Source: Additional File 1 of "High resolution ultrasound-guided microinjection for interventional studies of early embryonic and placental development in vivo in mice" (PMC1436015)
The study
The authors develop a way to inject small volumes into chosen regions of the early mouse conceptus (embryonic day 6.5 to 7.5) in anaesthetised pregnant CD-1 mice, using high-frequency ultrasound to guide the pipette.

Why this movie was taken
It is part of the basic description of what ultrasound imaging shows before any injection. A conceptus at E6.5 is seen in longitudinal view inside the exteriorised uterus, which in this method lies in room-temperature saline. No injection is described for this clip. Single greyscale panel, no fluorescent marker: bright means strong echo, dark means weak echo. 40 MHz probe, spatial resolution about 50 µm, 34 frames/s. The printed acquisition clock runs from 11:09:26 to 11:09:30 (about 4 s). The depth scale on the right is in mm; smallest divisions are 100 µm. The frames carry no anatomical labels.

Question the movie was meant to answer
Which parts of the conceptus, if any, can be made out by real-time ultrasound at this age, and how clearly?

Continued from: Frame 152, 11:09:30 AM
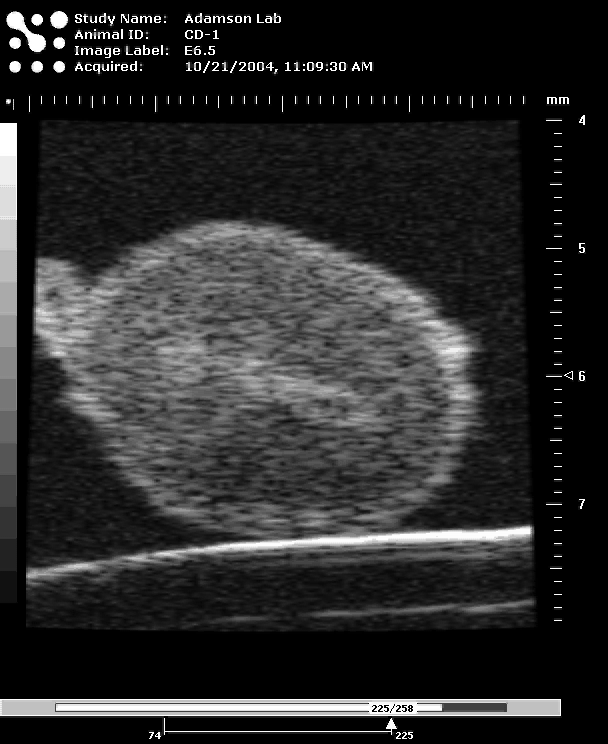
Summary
A mouse conceptus at E6.5 lies inside decidua, the transformed uterine stroma that nourishes it before it has a heartbeat or circulation. Over about 4 s the system showed no clear physiological change, as expected when gastrulation movements take hours. The uterine wall kept its outline, with no travelling contraction.

What changed was the visibility of an oblique echogenic axis, probably conceptus plus implantation chamber. At 11:09:26 it formed a band brightest over about 1.2 mm, split at its far end into two strands. During 11:09:27 the end farther from the tissue stub faded while a compact patch nearer the stub strengthened and then blurred. Fading was greatest early in 11:09:28; the band then returned, first aligned with the patch over about 1.4 mm and then lengthening. At 11:09:29 the far end and its strands were clear and the patch dimmed; at 11:09:30 this held, turned, and the patch and near half recovered. Decidual speckle retraced its earlier patterns after each turn, so the slice very probably swung back and forth through unchanged tissue. The reflector beneath the uterus shifted in step, and the turns lay about 2.3 s apart, which favours motion between probe and whole preparation over breathing (brief breaths, typically 30 to 60 per minute in isoflurane-anaesthetised mice, PMC6154312).

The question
The movie answers this partly. The implantation site and its wall are clear throughout. Within the decidua, the probable conceptus region can be located in real time, but only as a low-contrast echogenic axis whose visibility depends on slice position. By the acquisition counter, frames 74 (11:09:26) and 195 (11:09:29) show the band and its far strands best; frame 148 (11:09:28) shows patch and band nearly aligned; frame 131 (11:09:28) shows how completely the far end can be lost. No frame identifies embryo, ectoplacental cone or chamber, or resolves a fluid cavity or germ layer; the E7.5 clip from the same study, by contrast, shows plain echo-free cavities. Without labels or matched histology, even the conceptus identity of the band remains an inference.

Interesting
1. The compact patch, about 0.3 mm across, repeatedly lines up with the streak. It could be ectoplacental tissue, remnant uterine lumen or part of the embryo; in another study at about this age a strongly echoing spot was assigned to the embryo and the uterine lumen was still visible (PMC4037759). I am fairly confident it is real tissue, but not which. Three-dimensional ultrasound followed by serial histology of the same oriented site would test this.

2. Decidua on the streak's deep side returns weaker echo, though its border shifts with the slice. This could reflect regional differences in cell packing, matrix or vessels, or sound lost in overlying tissue; the deep decidua is also weaker in the E7.5 clip, which favours sound loss. Confidence in a biological cause is low. Imaging the same site from the opposite side would separate these: a tissue difference should stay with the same decidua.

3. The streak's far end splits into two strands about 0.2 mm apart around a weaker-echo core, at the start and again from 11:09:29. The same spacing recurs in unrelated speckle and exceeds the stated resolution about fourfold, so I am fairly confident the pair is real. Chamber walls or the two sides of an egg cylinder would both fit, and confidence in either is low. Closely spaced planes matched to sections would decide.

